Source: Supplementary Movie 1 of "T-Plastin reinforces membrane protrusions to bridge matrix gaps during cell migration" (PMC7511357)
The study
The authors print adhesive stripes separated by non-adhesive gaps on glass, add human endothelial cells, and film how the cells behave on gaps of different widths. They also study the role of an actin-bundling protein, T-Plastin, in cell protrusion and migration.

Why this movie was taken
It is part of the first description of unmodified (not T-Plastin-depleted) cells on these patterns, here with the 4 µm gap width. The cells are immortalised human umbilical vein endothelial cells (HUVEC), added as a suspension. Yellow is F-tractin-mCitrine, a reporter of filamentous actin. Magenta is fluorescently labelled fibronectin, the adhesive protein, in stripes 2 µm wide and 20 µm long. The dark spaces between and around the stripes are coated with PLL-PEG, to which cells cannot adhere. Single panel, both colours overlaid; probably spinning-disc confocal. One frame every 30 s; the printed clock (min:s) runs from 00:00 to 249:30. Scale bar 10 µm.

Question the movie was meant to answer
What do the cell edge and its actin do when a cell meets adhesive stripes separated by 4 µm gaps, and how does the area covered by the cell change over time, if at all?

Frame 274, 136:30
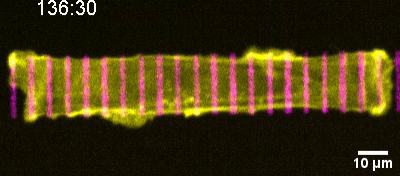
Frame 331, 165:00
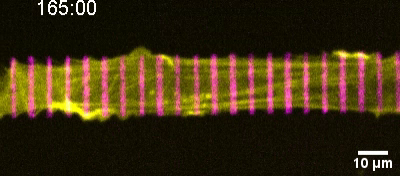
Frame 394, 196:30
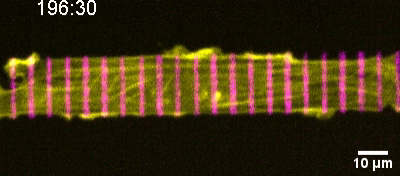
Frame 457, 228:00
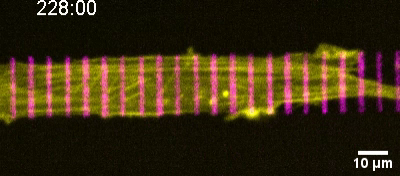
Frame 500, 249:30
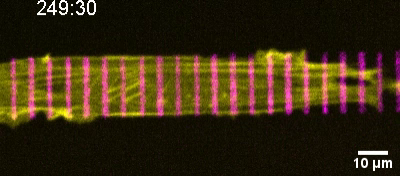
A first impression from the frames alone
Late retractions alternate between the two flanks, like a see-saw. Seen: one flank has lost a corner at 148:00-149:30 while the other leaves the field. Around 170:00 the second flank has lost a corner while the first is again broad. By 181:00-186:00 the first tapers and splits while the second has recovered. At 191:00-192:00 the second has slipped as the first touches a further stripe. From 202:00-228:00 the first fails again while the second is refilled. The approximate cycle is 40 min. Inference: a long-range variable shared through the cell (membrane tension, myosin pull along the lengthwise bundles, or a limited pool of actin or Rac activity) makes one flank win while the other loses. Notes treat the flanks as each alternating, not as out of phase with one another. Only two or three cycles are visible, and ends beyond the field are hidden.

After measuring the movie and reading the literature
Two ends of a stretched cell take turns
In one endothelial cell spread along a striped track, five losses of coverage alternated between the two ends over about an hour and then the pattern broke down, which fits a cell switching direction irregularly but could also be chance.

First, what could not be tested: the tips of this cell are outside the frame, no movie perturbs tension, myosin or Rac, and among the movies opened no other unmodified cell on 4 µm gaps is filmed late enough. The cause of any coupling is therefore open.

An endothelial cell that has filled a ladder of adhesive stripes has two ends left to move. The first reader saw them lose ground alternately with a ~40 min cycle. I measured the covered fraction of the stripe band at each end in every frame.

The alternation is there for an hour. The right end thins at 148.5 min, the left at 169.5, the right at 184, the left at 192.5 and the right, more weakly, at 204.5: 5 of 5 events alternate, in one cell. That order would arise by chance one time in ten. Coverage is anticorrelated (r = -0.47, 148-228 min; surrogate p 0.01-0.05, but up to 0.12 for 150-198 min). Crops confirm real detachment and refilling. The ~40 min cycle is not there: intervals are 20-39 min. After 205 min the right end stays depleted, the left is at ceiling, and both dip together near 230 min.

An interior actin spot drifts with the coverage difference (r = 0.75), which looked like evidence for a cell-wide see-saw. On checking, it follows the right end (r = 0.78) and hardly the left (r = 0.34, p = 0.09), so it does not establish coupling. More robust is the contrast with early spreading, when both ends advance in phase (r = +0.91; +0.75 to +0.88 after removing shared slowing).

Movie 5, same gap width and both ends visible, shows a cell moving left, back right, then left. Its ends oppose until 170 min (r = -0.69) but not later (r = +0.43). It carries tagged T-Plastin. Movies 2, 6 and 7 show no significant opposition.

My best reading, about 50%, is irregular direction switching with opposite ends competing; chance ordering of independent corner retractions is nearly as likely, about 40%.

The paper does not report this in the text or in Figs 1, 5, S1 and S4, which stop within about an hour of contact. The behaviour is known: melanoma cells with opposite lamellipodia out of phase, modelled as competition for Rac and Rho (PMC5436877), and spread oscillatory states on lanes whose noisy oscillations have no fixed phase (PMC11062138). What remains is one further, weakly supported cell in a new setting.

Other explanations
1. Independent noisy retraction of corners that happened to alternate (about 40%). For: dips are corner events (left almost only the upper corner; right lower at 148.5, 181.5, 237 min; right upper at 184.5, 204, 227.5 min); irregular intervals; order probability 0.1; failure after 205 min; spot tied to the right end only. Against: joint dips rarer than expected; correlation p 0.02-0.05 over 148-228 min.
2. A true internal oscillator of ~40 min (about 3%). Against: intervals 20-39 min, then loss of rhythm; at most 3-4 minima per end.
3. Neighbour cells outside the field acting on one end (about 5%). For: a bright object at the upper right edge at 118-121 min; a neighbour does arrive in Movie 2. Against: in Movie 1 it is gone by 122:30 (frame 246), before the dips; the left end dips too. Hidden contact cannot be excluded.
4. Imaging artefact (focus, bleaching, threshold, drift): under 2%.

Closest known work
PMC5436877 (Holmes et al., PLoS Comput Biol 2017; opened), nearest: describes the observations of Park et al. 2017 on melanoma cells on fibronectin-coated post arrays, including 'two lamellipodia at opposite cell ends oscillating out of phase (protrusion in one lamellipod coincides with retraction of the other)', and models competition for shared Rac/Rho pools. Same: phenomenon and nearly the same proposed cause. Different: melanoma, topographic posts. What is left as new: only the setting, an endothelial cell on discrete stripes with non-adhesive gaps, n = 1.
PMC11062138 (review of 1D mesenchymal migration, 2024; opened): protrusions at both ends, 'spread oscillatory' state, spontaneous reversals, models with protrusion competition through membrane tension. It also says noisy oscillations have no specific phase relation, which favours the chance rival.
PMC13279283 (Nat Cell Biol 2026; abstract only): Rac protrusion raises tension and activates Rho at the opposite side; candidate mechanism only.
Park et al. 2017 itself was not found by the search and not opened.

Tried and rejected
Interior spot as proof of two-end coupling: rejected because it follows the right end only; in sub-windows its correlation with the coverage difference is r = 0.68 (p = 0.18) for 148-174 min, 0.53 (p = 0.08) for 174-222 min, 0.66-0.67 (p = 0.03) for 174-239 and 192-239 min. Tiled phase correlation of the interior: tiles disagreed in direction. Left/right area about a fixed midline in other movies: confounded by translation; its nominally significant Movie 2 and Movie 7 velocity anticorrelations did not survive use of end velocities. Lag analysis: minima near 0 and 25 min, too few cycles for a period. Neighbour contact: object present at 118-121 min, gone before the first dip. Searches on stick-slip, microtubule reversal and endothelial lines gave no closer paper.

